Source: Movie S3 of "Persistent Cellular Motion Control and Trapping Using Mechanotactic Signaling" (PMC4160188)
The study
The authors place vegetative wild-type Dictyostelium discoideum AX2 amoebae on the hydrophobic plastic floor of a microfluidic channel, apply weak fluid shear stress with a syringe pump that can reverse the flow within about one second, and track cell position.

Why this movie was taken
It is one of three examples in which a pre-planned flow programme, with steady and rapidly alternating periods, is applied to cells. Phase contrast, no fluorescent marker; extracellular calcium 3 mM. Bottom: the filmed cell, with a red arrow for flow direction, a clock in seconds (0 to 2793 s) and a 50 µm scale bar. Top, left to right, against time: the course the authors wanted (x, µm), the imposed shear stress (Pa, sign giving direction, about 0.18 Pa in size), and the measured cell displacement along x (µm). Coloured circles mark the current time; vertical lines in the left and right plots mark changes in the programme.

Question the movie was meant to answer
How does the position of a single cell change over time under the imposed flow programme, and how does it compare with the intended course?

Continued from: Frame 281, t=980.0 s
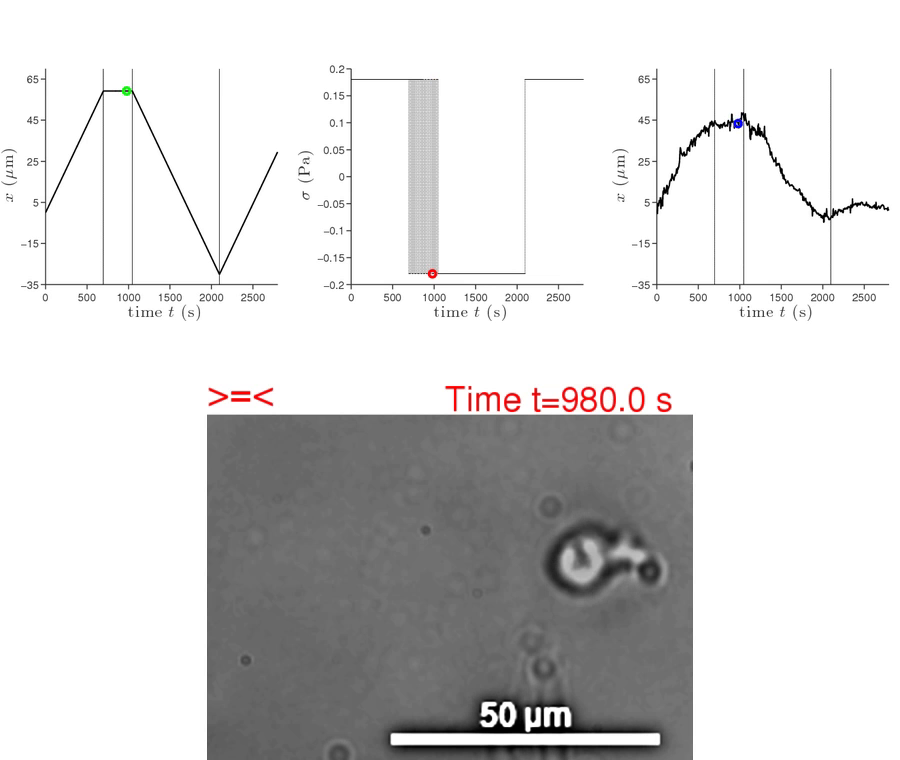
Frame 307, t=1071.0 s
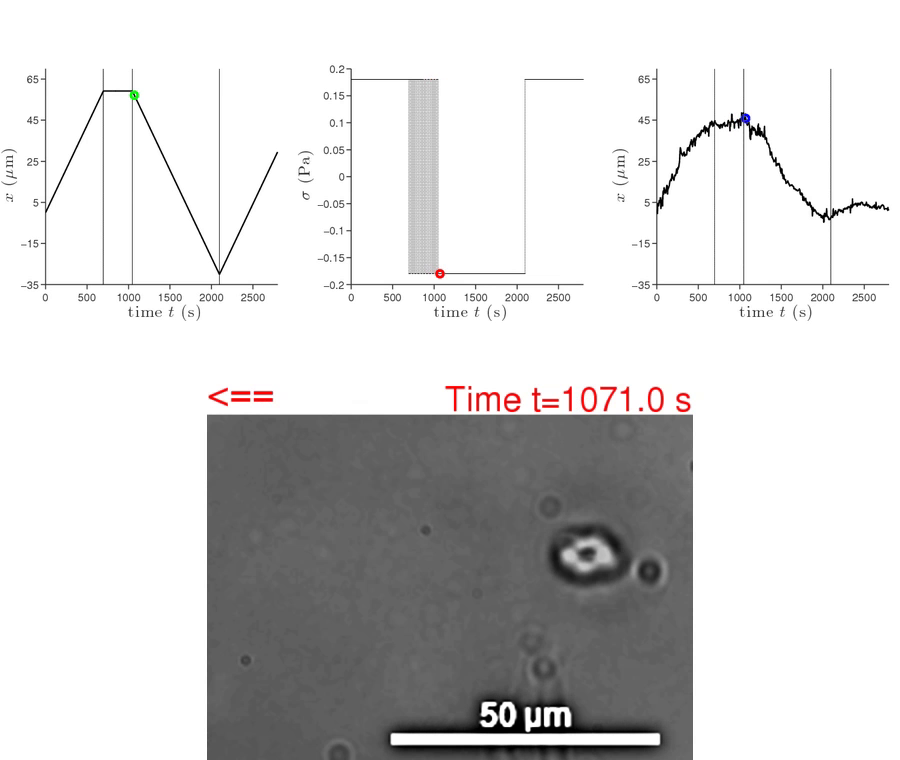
The cell reaches the stationary object once more, its third contact including that at 672 to 679 s, but does not take it up, and shows no clear downstream response in about 20 s of steady reversed flow. The previous protrusion is gone by 994 s. By 1022 s a broader lobe touches the object, with a thin process on its flank, and at 1029 to 1036 s the lobe reaches alongside and slightly past it. A short stub still abuts it at 1043 s, yet the object is left behind in place. This weakens the phagocytosis idea: probably no cup closed, or the particle was too firmly stuck. Repeated regrowth on one side could reflect leftover local polarity or attraction to the contact.

Flow settles into the reverse direction around 1050 s. At 1057 s the cell has let go and carries a narrow process pointing obliquely upstream; by 1071 s that is withdrawn and the cell is compact, about 13 to 15 µm long. Losing the upstream-facing process fits a reversing cue, but earlier protrusions also failed this quickly. The opposite edge shifted only 1 to 2 µm, so the body has not begun travelling; displacement peaked near 48 µm with the lobe, then settled around 46 µm.

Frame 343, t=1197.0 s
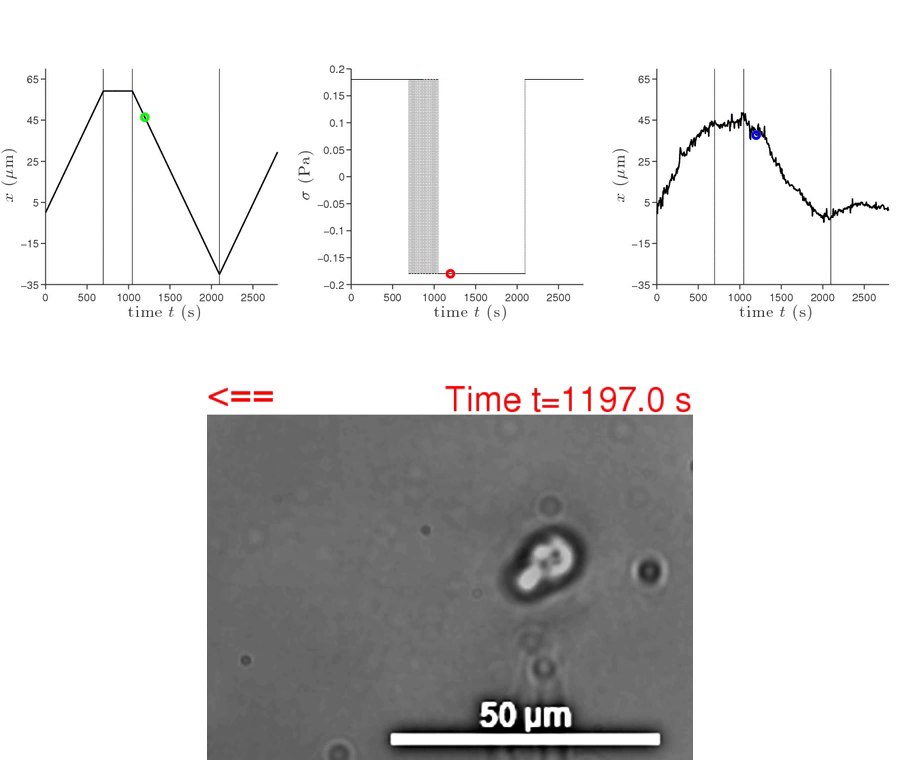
The cell has reversed its direction of travel, and the turn starts early: by 1085 s, about 35 s after the switch to steady reversed flow, both edges have moved about 3 µm toward the new downstream side. Displacement falls from about 46 to 38 µm in 126 s, roughly 4 µm/min against 5 planned, and the cell leaves the stuck object behind, so that contact no longer holds it.

The turn does not wait for one stable front. A thin process points across the flow at 1085 to 1092 s. By 1120 s a narrow lobe reaches obliquely downstream; it is longest at 1127 s, when the cell measures about 22 µm, and has shrunk to a knob by 1134 s. By 1155 s another knob sits on the opposite downstream flank, and by 1176 s both are gone. At 1197 s a broader lobe extends from the first flank again. Probably competing actin-rich fronts are now biased toward the new downstream half.

Unlike many earlier extensions, the rear follows, moving about 8 µm to the front's 9. Both edges moving together could include sliding, but the stall from 1134 to 1183 s under constant shear favours stepwise crawling.

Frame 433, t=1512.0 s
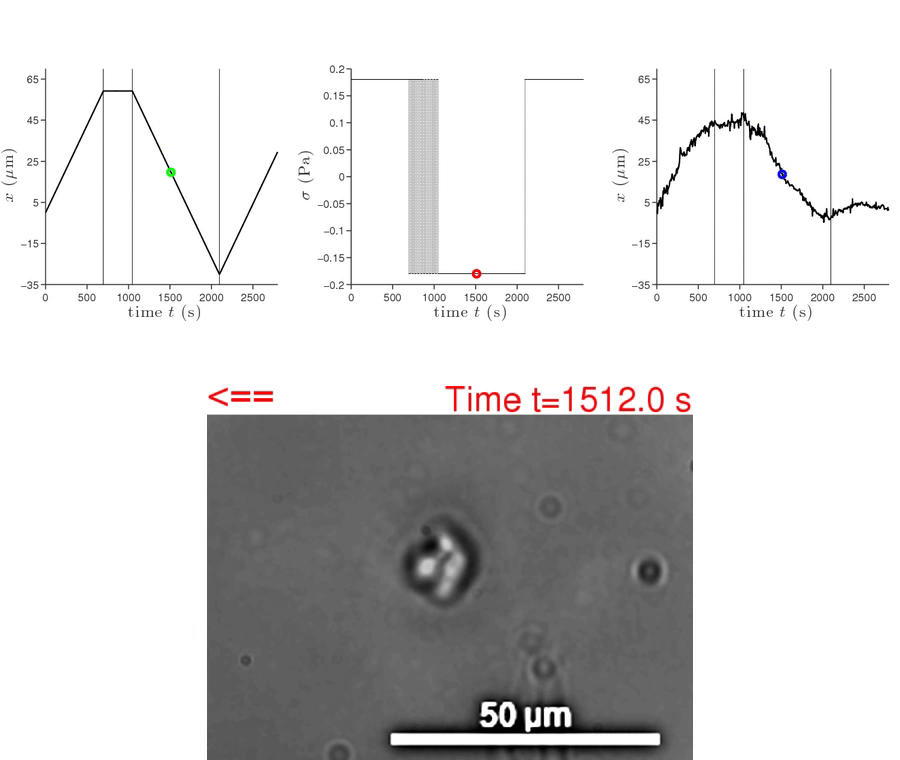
The cell first stalls and then travels steadily downstream, so the same shear accompanies both rest and motion. Its oblique lobe swings into line with the flow by 1211 s but is drawn in by 1225 s, taking the downstream edge back about 3 µm by 1267 s, while the rear gains only 1 to 2 µm up to 1302 s. At 1295 to 1302 s the cell is a broad wedge with a thin process reaching some 3 to 5 µm obliquely downstream. The process is withdrawn by 1309 s, yet by 1358 s the body has occupied that ground and the rear has followed by about 6 µm. The process itself was therefore probably not a lasting anchor; better rear release, perhaps through myosin II contraction, would explain the change.

From 1302 to 1512 s the cell covers about 18 µm, roughly 5 µm/min, slowing once around 1430 to 1477 s. It stays fairly compact, with a thin downstream process at 1421 to 1428 s and a short broad lobe at 1498 s, and both edges move together, so low, broad protrusions or some sliding after weakened adhesion could both contribute. By 1512 s it meets a small stuck particle; no uptake is evident.

Displacement, about 19 µm, now matches plan, but by coincidence: the slower return offsets the earlier outward shortfall.

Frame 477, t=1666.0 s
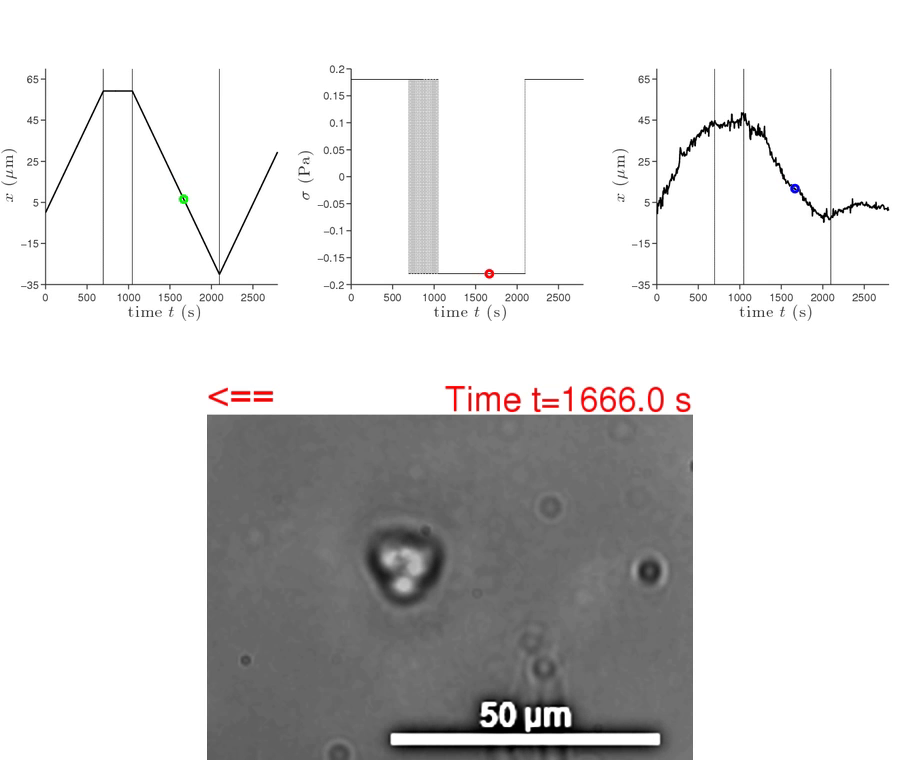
The cell keeps heading downstream but at about half its previous pace: under unchanged shear it covers roughly 7 µm in 154 s (about 2.7 µm/min), while the plan asks for 13, so it now trails the intended return by about 5 µm. It makes one distinct front: by 1519 s a lobe has pushed about 4 µm obliquely downstream beside the stuck particle, and from 1526 to 1533 s its end is broad and forked, as in competing pseudopods or a shallow macropinocytic cup. By 1540 s it has merged into the body, which keeps about 3 µm of the gain while the rear has moved somewhat less. The front then creeps only about 1 µm to 1589 s while the rear catches up. Further small steps follow without a long pseudopod, probably by short, broad actin-driven protrusion, with the body broadening across the flow by 1638 s and becoming wedge-shaped by 1666 s. These uneven steps favour crawling, although the similar net shift of both edges leaves room for some sliding.

The stuck particle stays put as the cell passes over or alongside it and reappears at the upstream flank, so it was neither captured nor an anchor.

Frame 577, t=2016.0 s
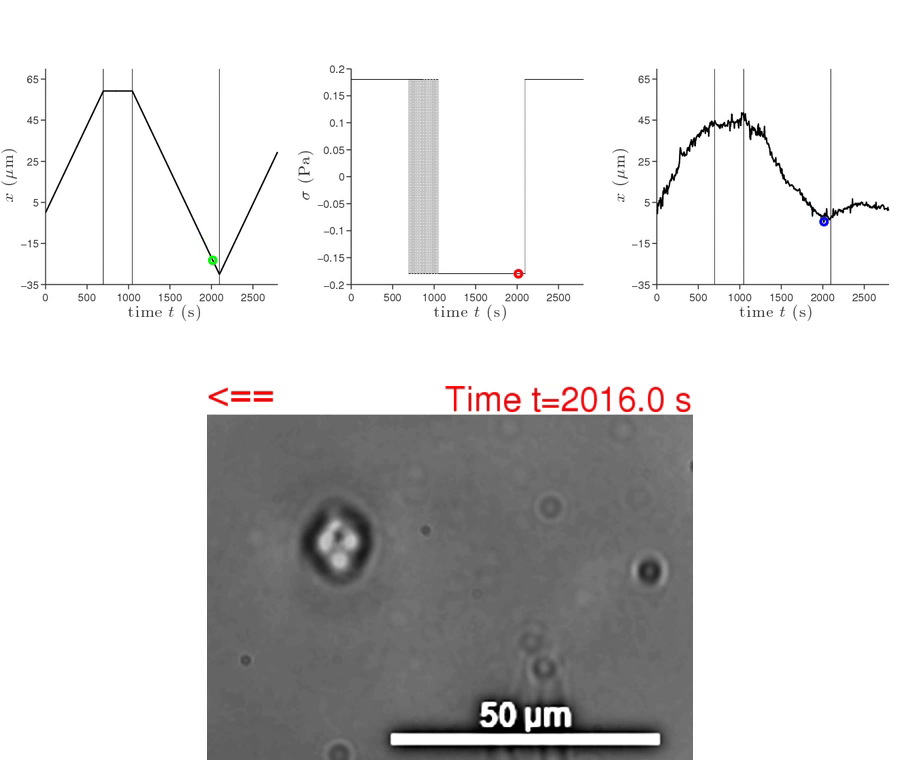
The cell still crawls downstream, but in uneven steps that yield only about 12 to 13 µm of body travel in 350 s (roughly 2 µm/min, against 5 planned). It sits still until 1722 s. It then stretches along the flow to about 19 µm by 1757 s and shortens as the rear is pulled in, and it keeps going to 1827 s, by which time the front has gained about 8 µm and the rear about 7. A brief stretch at 1841 s marks a pause, after which the rear advances about 5 µm and the front 3, shortening the cell by 1904 s. A pointed front at 1918 to 1925 s and an oblique stretch by 1960 s follow, ending in a compact cell at 2016 s, its front slightly withdrawn.

The alternation suggests actin-driven extension followed by rear release, probably with myosin II contraction, and argues further against sliding, since shear never changed. Pace also fell late in the first steady-flow period, so partial adaptation to sustained stress is plausible, though fatigue, firmer grip or chance remain possible.

The stuck particle is left behind. Displacement reads about −4 µm at this instant, but the preceding readings and the outline put the cell near −1 to −2 µm, just past its starting point and about 21 µm short of plan.

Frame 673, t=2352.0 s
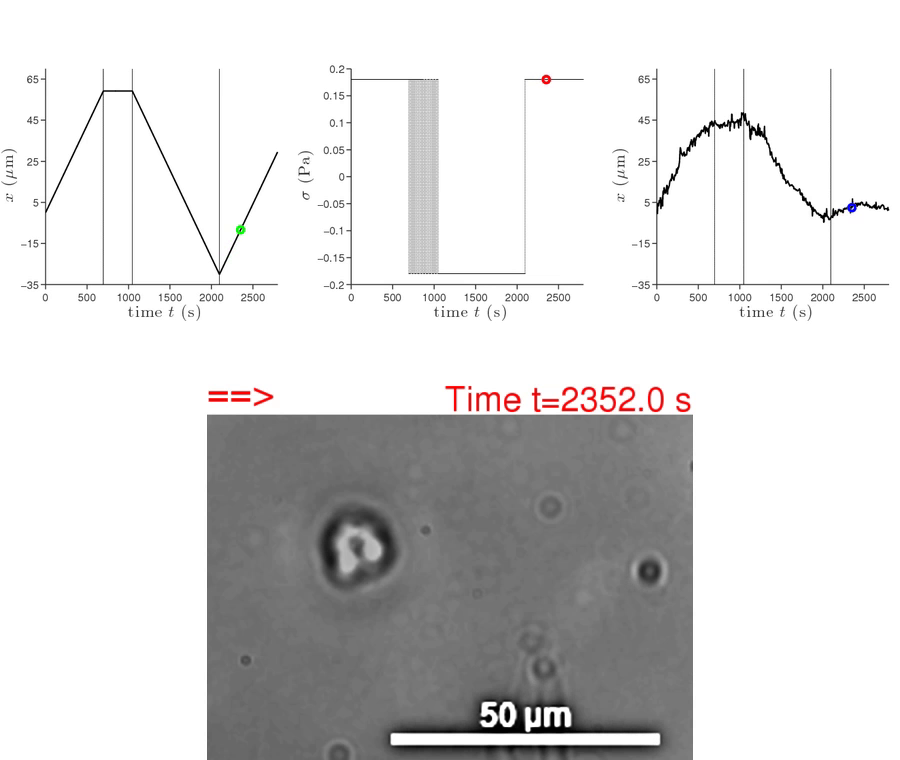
The cell reverses a second time, but feebly. Under the last of the old flow, it makes one more oblique downstream lobe at 2065 to 2086 s, whose edge advances 2 to 3 µm while the rear follows by about 1 µm. That lobe is already gone by 2093 s, before the flow switches near 2100 s, so its loss is not a response to the reversal. At 2121 to 2128 s the cell stretches about 17 to 19 µm across the flow, perhaps an intermediate in turning, though it has made such stretches under steady flow too.

By 2184 s the new downstream edge has gained about 3 µm, and a thin process trails obliquely upstream, probably a retraction fibre. Advance then pauses to 2240 s before a slower creep. From 2128 to 2352 s both edges shift only about 4 to 5 µm, just over 1 µm/min; in the 250 s after the switch the cell gains about 5 µm, against 8 to 10 in the same time after the first reversal.

The cell therefore still turns with the flow but converts little of this into travel, consistent with declining responsiveness or firmer grip. It reads about 11 µm ahead of plan only because it had fallen short of the planned turning point.

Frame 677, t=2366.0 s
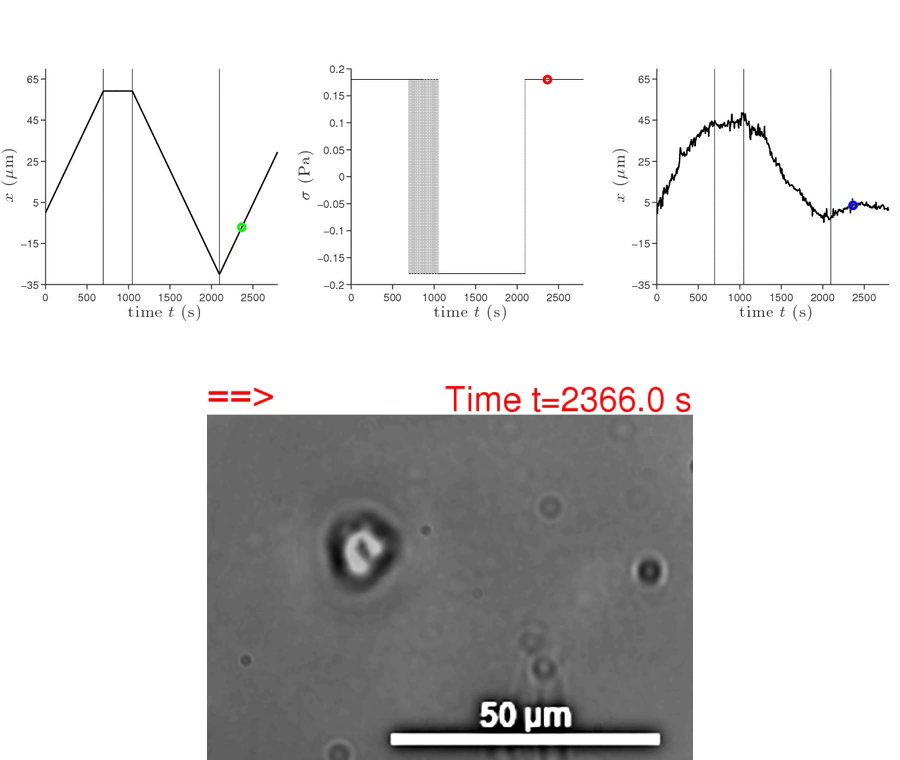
The cell barely travels in these 14 s: both edges move about 1 µm downstream, mostly after 2359 s, and it puts out no distinct pseudopod. The downstream flank becomes slightly more angular while the body stays compact, about 13 to 14 µm across. That could be a low, broad actin-driven advance with the rear released alongside it, but such a small shift could equally be a slight slide or a shape change, and it is too brief to show that the pace has recovered.

The interior changes more than the outline. A bright horseshoe around a darker centre narrows by 2366 s into an oblique ring, probably as vacuoles and cytoplasm rearrange or the cell changes thickness; phase contrast cannot identify the compartment.

Tracked displacement jumps from about 2.5 to 6 to 7 µm at 2359 s, then falls to about 4 µm. The edges make no such excursion, so the peak probably reflects altered internal contrast rather than a rapid forward-and-back movement.

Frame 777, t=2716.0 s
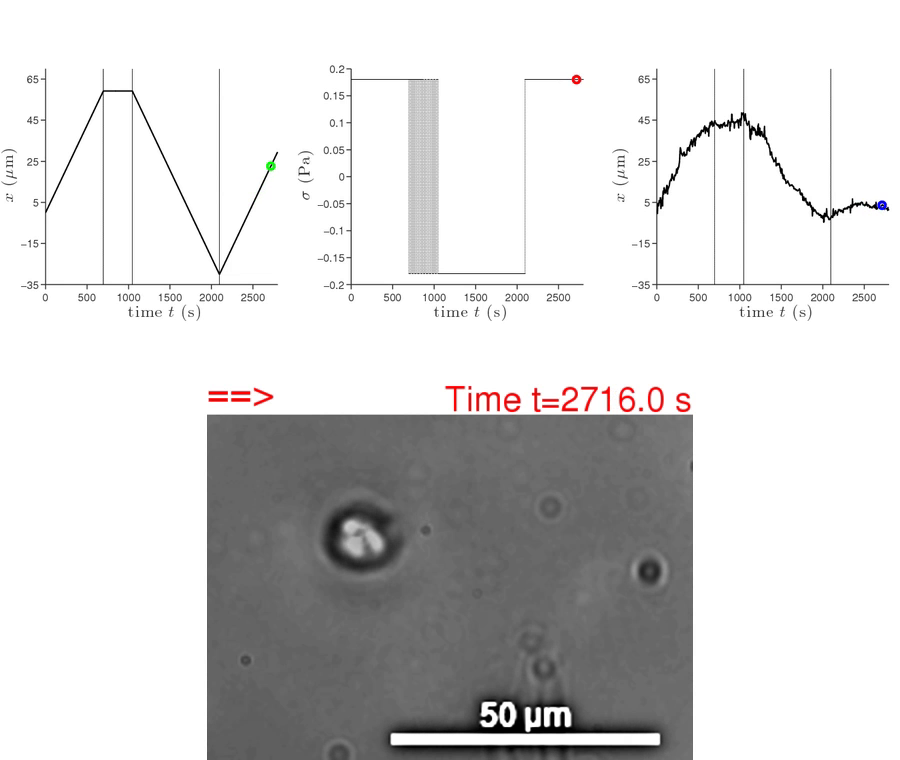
The cell has stopped following the flow: over 350 s of unchanged shear it makes no net downstream progress, although the plan asks for nearly 30 µm. It now trails the intended course by about 19 µm after having read ahead of it.

It has not become inactive, but its protrusions point both ways. The downstream edge gains about 2 µm by 2478 s, where a rounded knob, a bleb or small pseudopod, points obliquely downstream toward a stuck particle; it is gone by 2492 s. At 2520 to 2534 s a tapered process instead points upstream, and at 2618 to 2625 s a short pointed front faces downstream again. The cell bears small irregular bumps across the flow at 2639 to 2660 s, and from 2688 to 2702 s a faint, round-tipped process reaches obliquely upstream. By 2716 s it is compact, having drifted about 2 µm crosswise.

The second reversal therefore did not produce lasting repolarization. Upstream-facing protrusions under steady flow suggest that the shear cue no longer biases where fronts form, and none of them wins enough grip to move the body. Loss of responsiveness or stronger adhesion could each contribute; rounding before division is unlikely in a cell that keeps protruding, and no furrow is visible. Drag alone clearly does not move this attached cell.

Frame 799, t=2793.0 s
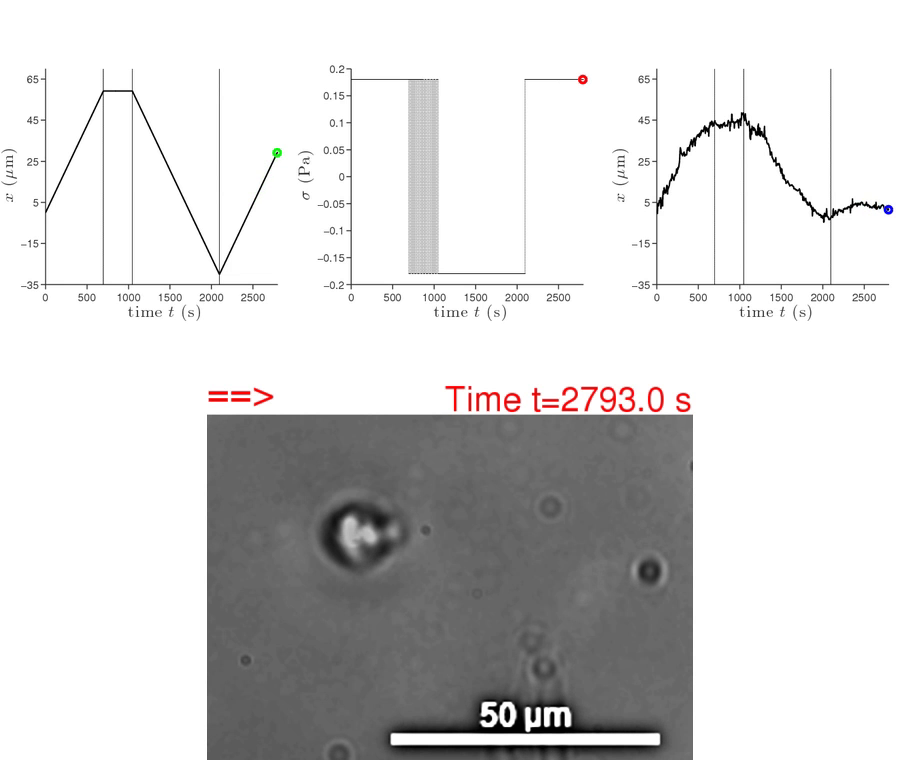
The cell ends the programme still making protrusions but not travelling, so what it has lost is productive, directed crawling rather than motility itself. It stays compact to 2751 s and shifts 1 to 2 µm against the flow. By 2765 s it puts out a narrow process, about 4 to 5 µm long, mostly across the flow and slightly upstream. This persists to 2779 s but is gone by 2786 s, when a small rounded knob, a bleb or new pseudopod, faces downstream; the knob remains at 2793 s. The body has regained its ground, for almost no net movement.

Fronts probably still compete, with the shear cue too weak, or grip too unfavourable, to let one win.

Displacement ends near 1 to 2 µm against about 29 planned. Shear thus steered this cell out, accompanied a hold and turned it back, but with a falling yield: the last leg gained only about 5 of 59 µm. One cell cannot separate adaptation, damage, changed adhesion or chance.

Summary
This vegetative amoeba crawls by competing, short-lived fronts. In such cells, actin extends pseudopods, and adhesion and myosin II contraction decide whether the body follows. Steady shear probably biases which fronts succeed; in other work, shear left the speed of vegetative cells near 2.5 µm/min but doubled their persistence (PMC3919814). From 0 to about 700 s the cell moved downstream in bursts and stalls, covering about 45 µm, fast at first (about 5 µm/min to 406 s) and then slowly. Under alternation about every 14 s (700–1050 s) it stayed in place but kept extending and withdrawing protrusions on several sides, consistent with opposing cues cancelling. After reversal at 1050 s it began moving back by about 1085 s without settling on one lasting front. It stalled to 1302 s, covered about 18 µm by 1512 s, then slowed, turning near −3 µm by about 2086 s. The second reversal, at 2100 s, brought only weak travel; after about 2366 s the cell made no net downstream progress while still protruding, sometimes upstream. Stalls under unchanged shear favour active crawling over dragging, although some sliding is possible.

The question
Partly answered. For this cell, position follows the sign of the programme: out (0 to 560 s), hold (about 700 to 1050 s, seen at 980 s), back (1085 to about 2086 s, seen at 1666 s), then a feeble second outward leg (2128 to 2366 s). It follows the intended distances poorly. The cell reached about 45 µm against 59, turned near −3 µm against −30, and ended near 1–2 µm against 29 (2793 s). Close matches at 224 and 406 s reflect good early tracking; that at 1512 s is coincidental. Direction was therefore steered better than speed. In the paper's two companion movies, four other cells also turned with the flow and covered only about 30–50% of their final leg, so late shortfall is not peculiar to this cell. With no unstimulated control, chance wandering and time-dependent decline cannot be excluded.

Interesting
1. The cell slowed within both long steady legs, yet regained about 5 µm/min (1302–1512 s) after alternation and reversal. This could mean adaptation that a changed stimulus partly resets. Over the whole movie, however, long extensions faded: the cell was longer than 20 µm in over a third of frames before 434 s and in almost none after 1302 s. Confidence is moderate for the slowing, high for the loss of long extensions, low for the cause. Test: track many cells under steady, periodically reversed and no flow, imaging cytosolic calcium and adhesion area.

2. Many lobes collapsed within tens of seconds without moving the body (434, 525, 693 s), whereas a mostly compact cell travelled efficiently from 1302 to 1512 s. Grip and rear release may limit travel more than protrusion does. Confidence is moderate for the pattern, low for the mechanism. Test: image LimE and myosin II reporters with interference reflection, and compare talin and myosin II mutants.

3. The cell touched one stuck object three times, at the end of steady flow (672–679 s) and twice during alternation (973–980, 1022–1043 s), without taking it up. Local contact might guide protrusions when flow cues cancel, or a cell resting a few micrometres away may meet it by chance. Confidence is low. Test: score protrusion direction around randomly placed beads under steady and alternating flow.

